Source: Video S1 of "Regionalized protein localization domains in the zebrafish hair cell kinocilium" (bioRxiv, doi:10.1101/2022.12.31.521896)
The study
The authors look for cilium-associated genes expressed in zebrafish sensory hair cells, make transgenic fish carrying fluorescently tagged versions of three of the proteins (Ankef1a, Odf3l2a, Saxo2), and examine where each protein sits in the hair cell and whether overexpressing it affects the kinocilium, the single long, non-motile cilium on the cell's apical surface.

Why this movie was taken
It is part of the description of fish overexpressing Saxo2 tagged with the red protein mKate2 under the hair cell promoter myo6b; from the text, apparently the highest-expressing of several lines. A live, anaesthetised 5-day-old larva is filmed by confocal microscopy at a lateral crista, an inner ear sensory patch. Magenta is Saxo2-mKate2; grey is presumably transmitted light. Single panel: kinocilia project upward from the hair cell bodies at the bottom. 20 frames over 60 s (about 3 s apart); depth 4.7 µm; field 40 × 40 µm.

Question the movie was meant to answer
How is Saxo2-mKate2 signal distributed in the kinocilia and cell bodies, and does its position change over one minute?

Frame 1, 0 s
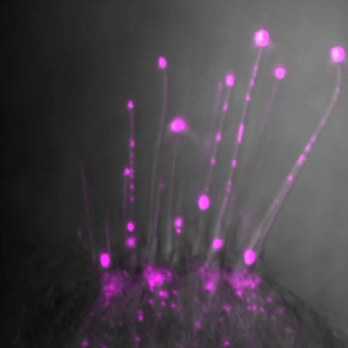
The lateral crista is an inner ear patch that senses head rotation once the semicircular canals mature; in larval zebrafish the canals are not yet fully functional [PMC2941499]. Each hair cell raises a single kinocilium, a microtubule-based cilium, from its apical surface beside the actin-filled stereocilia. The kinocilia normally reach into the gelatinous cupula and carry its deflection to the hair bundle, where mechanically gated channels open. Saxo2 is named for a family of proteins that bind and stabilise axonemal microtubules. Here the myo6b promoter drives excess Saxo2-mKate2, and the minute of filming tests whether it stays put or moves.

At the start, the hair cells have loaded Saxo2-mKate2 into their kinocilia very unevenly. Most of the long kinocilia, up to about 27 µm in view, end in a bright bulb; the largest are over 1 µm across, far wider than a typical axoneme, so surplus protein has probably piled up at the tips. Shafts carry faint signal with brighter beads, which could be transported cargo or fixed aggregates. Large deposits also lie lower down, close above the cell surface; these could be swellings on the shafts or tips of shorter kinocilia overlapping in this 4.7 µm depth. Inside the cells, Saxo2-mKate2 clusters beneath the apical surface, with scattered puncta deeper, perhaps unincorporated protein. One frame cannot show which pools are mobile.

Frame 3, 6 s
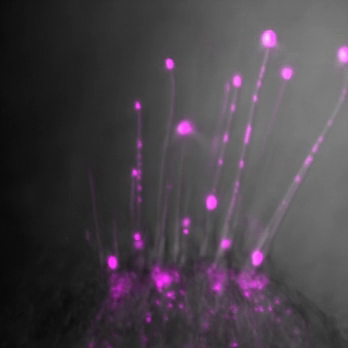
Most Saxo2-mKate2 in the kinocilia stays put over these six seconds, but one pool near the cell surface is mobile. The whole patch drifts sideways by about 0.8 µm, bodies and kinocilia together, so the larva or stage probably moved. Allowing for that, the tip bulbs stay in place and the shaft beads keep their spacing. This weakens the idea that those beads are steadily moving transport cargo and favours aggregates held on the axoneme, at least over this interval.

The exception is one of two stacked deposits just above the apical surface. The upper one drops about 1.6 µm toward the cell within 3 s, overlapping its neighbour, then sits about 0.7 µm above it at 6 s. That drop, at least about 0.5 µm/s, is within reach of intraflagellar transport, which in zebrafish crista cilia averages about 1.55 µm/s toward the base and 0.68 µm/s toward the tip [PMC11643619]. The reversal could equally reflect diffusion of an unbound aggregate or passive swaying of a short kinocilium. Saxo2 clusters inside the cells keep their overall arrangement.

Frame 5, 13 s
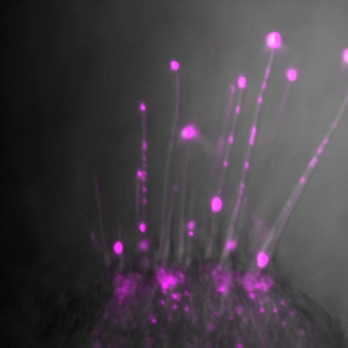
Saxo2 deposits near the cell surface now make separate jumps toward the kinocilium tips, so this mobile pool is not confined to one deposit. With the continuing drift of the whole patch removed, the deposit that dropped earlier rises about 1.3 µm by 9 s, then stops. A larger one over the neighbouring cell holds still until 9 s, then climbs nearly 2 µm by 13 s, at an average of at least 0.5 µm/s. A faint shaft lies above it before the jump and remains visible afterward, so it is probably sliding along a kinocilium; that weakens the passive-swaying idea.

The stop-and-go movement and the first deposit's reversal would fit intermittent attachment to ciliary motors, but confined diffusion could also produce them. Meanwhile, shaft beads and most tip bulbs keep their places, as expected of protein held on the axoneme. One mid-height bulb sinks about 0.4 µm, perhaps through bending. The cytoplasmic clusters show no clear redistribution.

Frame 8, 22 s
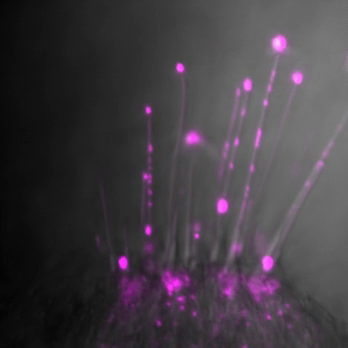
The mobile Saxo2 deposits near the cell surface are shuttling back and forth rather than progressing toward the kinocilium tips. Between 13 and 16 s, both mobile deposits, over neighbouring cells, drop about 2 µm toward their cells. The smaller one returns to almost its former height by 19 s and stays there. The larger, its earlier climb undone, stays low at 19 s and then creeps up, regaining about 0.7 µm in all by 22 s.

So the climbs seen by 13 s were reversible excursions, which weakens the case for sustained motor transport toward the tip. Dropping together suggests a shared push, perhaps fluid or tissue movement acting on loosely held aggregates, although their different recoveries also leave room for independent diffusion or motors switching direction.

Shaft beads and most tip bulbs again move only with the drifting patch, so most Saxo2 in the kinocilia remains anchored. The mid-height bulb sinks another 0.3 µm. The cytoplasmic clusters do not visibly redistribute; some signals dim or sharpen, probably through slight focus drift.

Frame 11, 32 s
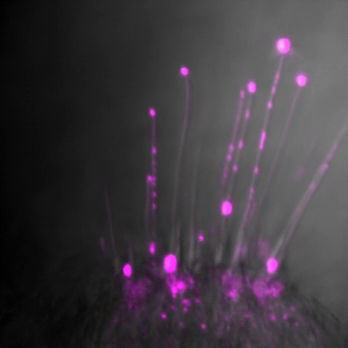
Saxo2 at mid-height on the kinocilia is not all fixed: the bulb that had been sinking has now apparently plunged to the cell surface. It barely moves by 25 s, descends about 3 µm by 28 s, and is gone from mid-height at 32 s, when a similar large deposit sits about 11 µm lower. At 28 s the bulb lies on the line of a faint third kinocilium, and the new deposit sits at that kinocilium's foot, where nothing bright lay before, so they are probably the same aggregate, though the final stretch fell between frames. The neighbouring shafts remain upright, so an aggregate sliding down this kinocilium fits better than bending. A faint streak trailing sideways from the bulb moves down with it and is gone by 32 s, so a bent distal end or a strand of membrane may have moved too. About 3.5 µm/s over that stretch is more than twice the mean transport speed toward the base in zebrafish crista cilia, 1.55 µm/s [PMC11643619], so passive release or recoil is also possible.

Meanwhile the smaller mobile deposit drops, rises and drops again by about 2 µm. Its larger neighbour moves down by 28 s as it rises, which weakens the shared push I suggested. Between 25 and 28 s two cytoplasmic puncta also shift by about 1 µm, one toward the apical surface and one deeper, while the subapical clusters keep their arrangement. Other bulbs and the shaft beads stay anchored.

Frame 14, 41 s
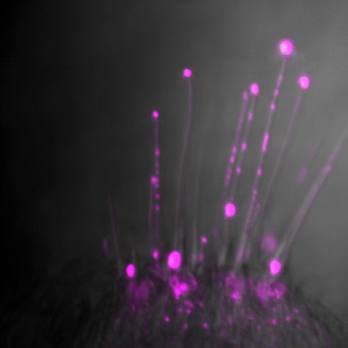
Saxo2 deposits near the hair cell surface are now making only small, uncoordinated moves, and the aggregate that apparently plunged there has not returned. With the patch's slow drift removed, the large deposit at the kinociliary base, probably that aggregate, rises about 0.5 µm by 35 s and then nearly stops. The smaller deposit beside it sinks by a similar amount over the same 3 s, then holds. The larger of the two early movers, farther along the surface, climbs about 0.5 µm by 38 s and falls most of the way back by 41 s. Neighbours moving in opposite directions argue further against a shared push, and favour separate confined motion, by diffusion or brief motor attachment.

A faint deposit appears by 35 s at the foot of the next shaft, where none was visible at 32 s, and sits about 0.9 µm higher by 38 s, so a small aggregate has probably moved into the base of that kinocilium or into focus there. A blurred deposit toward the opposite side rises about 0.9 µm and becomes more compact, so it is probably also moving nearer the focal plane. Tip bulbs, the remaining mid-height bulb and the shaft beads stay anchored, and the cytoplasmic clusters keep their arrangement. Mobility thus remains concentrated near the kinociliary bases.

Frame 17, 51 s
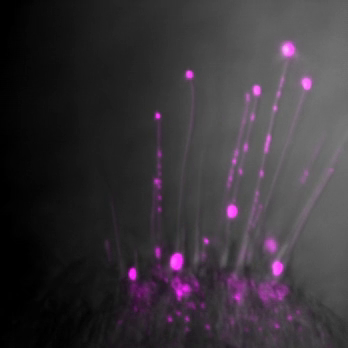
Saxo2 mobility near the kinociliary bases has picked up again, so the small moves noted at 41 s were a lull. With the patch's drift removed, the smaller deposit beside the large one rises about 0.8 µm by 44 s and another 1.8 µm by 47 s, then falls about 2 µm by 51 s. It moves along its shaft but turns back well below the lowest fixed bead, so it is probably a loosely held aggregate confined to the lower kinocilium. Diffusion or motors switching direction remain possible.

The deposit farther along the surface also rises and falls after 44 s, but by only about 0.5 µm, while the large deposit between fixed shafts stays still. A push shared by the whole patch is therefore unlikely.

Inside that central cell, two puncta shift up to about 0.8 µm, mostly deeper, while the subapical cluster holds. They may be slowly moving vesicles or aggregates. Tip bulbs, the mid-height bulb and shaft beads remain anchored.

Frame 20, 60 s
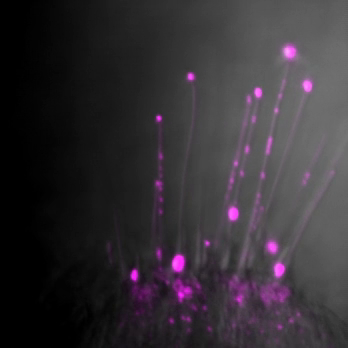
Saxo2 near the kinociliary bases keeps moving without net progress. With the patch's small drift removed, the smaller deposit beside the large one rises about 1.7 µm by 54 s, holds there through 57 s, then falls about 1.6 µm by 60 s, almost to where it began. It has swung about 2 µm along the same stretch of lower kinocilium since the first seconds, without passing the fixed beads above, and in nearly every frame it sits close to one of two levels rather than between them. This supports a loosely held aggregate confined to a short region with two preferred resting places, perhaps between a crowded axoneme above and the ciliary base below. Pauses and reversals could still come from motors or diffusion, which 3 s sampling cannot separate.

The deposit farther along the surface shifts by only about 0.3 µm, and the large one stays still, as do the mid-height bulb, tip bulbs and shaft beads. Inside the central cell, one punctum shifts slightly while the subapical clusters hold. Over the minute, most visible Saxo2 remained anchored, and a few deposits were mobile.

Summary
Hair cells of the lateral crista each raise a kinocilium that normally couples the overlying cupula to the mechanically gated hair bundle. Here they overexpress Saxo2-mKate2, named for a family of microtubule-binding proteins, and distribute it unevenly among tip bulbs, shaft beads, deposits near the cell surface and subapical clusters. Tip bulbs and beads that could be followed kept their places along the shafts for 60 s, apart from the patch's drift, as expected of protein held on the axoneme.

A few deposits moved. One small deposit on a lower kinocilium swung by about 2 µm in both directions throughout the minute, with a lull around 41 s and no net progress. A larger one over the neighbouring cell climbed about 2 µm by 13 s, fell back by 16 s and then made smaller moves. Between 25 and 32 s a mid-height bulb fell about 3 µm and then left its place, and a similar large deposit appeared about 11 µm lower, at the foot of the faint kinocilium on whose line the bulb had lain. They are probably the same aggregate. Neighbours often moved independently, arguing against one shared push. Inside the cells a few puncta shifted by up to about 1 µm, most clearly between 25 and 28 s.

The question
The movie answers the question partly. Distribution is clear from 0 s: Saxo2-mKate2 forms bright tip bulbs, faint and beaded shafts, deposits just above the cell surface, clusters beneath the apical surface and deeper puncta. Position over one minute is also clear in outline. Most signal holds its place (compare 0, 32 and 60 s), while a few deposits move in both directions, as the 3, 13, 16, 28, 32 and 47–60 s frames show.

The mechanism is not answered, because 3 s sampling cannot separate motors from diffusion. The small deposit's swings, at least about 0.6 µm/s, lie within the range of intraflagellar transport in zebrafish crista cilia (means 0.68 µm/s toward the tip and 1.55 µm/s toward the base [PMC11643619]), but the bulb's apparent 3.5 µm/s is well above those means. Stationary bulbs may still exchange molecules. Drift carries one tip out of view, and focus changes make brightness comparisons and some identities uncertain. There is no lower-expression comparison.

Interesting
1. The small mobile deposit reverses within the lower kinocilium without passing the fixed beads, and in 18 of 20 frames it sits near one of two levels about 2 µm apart. This could mean two weak binding sites, or a barrier above and the ciliary base below. I am confident of the reversals and the two levels, but not of their cause. Fast imaging with axoneme and membrane markers, before and after motor inhibition, would test it.

2. A mid-height bulb leaves its place by 32 s while neighbouring shafts stay upright, so a large aggregate may slide down its kinocilium toward the cell. Its disappearance is certain. Its link to the new basal deposit is probable: that deposit appears within one frame, much more abruptly than the focus changes elsewhere, and on the same faint shaft, but the final stretch was not filmed. A faint streak moved with the bulb, so some bending or a membrane strand may be involved. Photoconverting single bulbs and imaging fast volumes would settle this.

3. Some shafts carry stable, irregular beads, while others ending in bulbs look smooth. Beads could mark preferred binding sites, local axonemal damage or dose-dependent aggregation. I am fairly sure of the difference, though focus contributes, and unsure of its cause. Bleaching beads, correlative electron microscopy and lower-expressing lines would distinguish these.

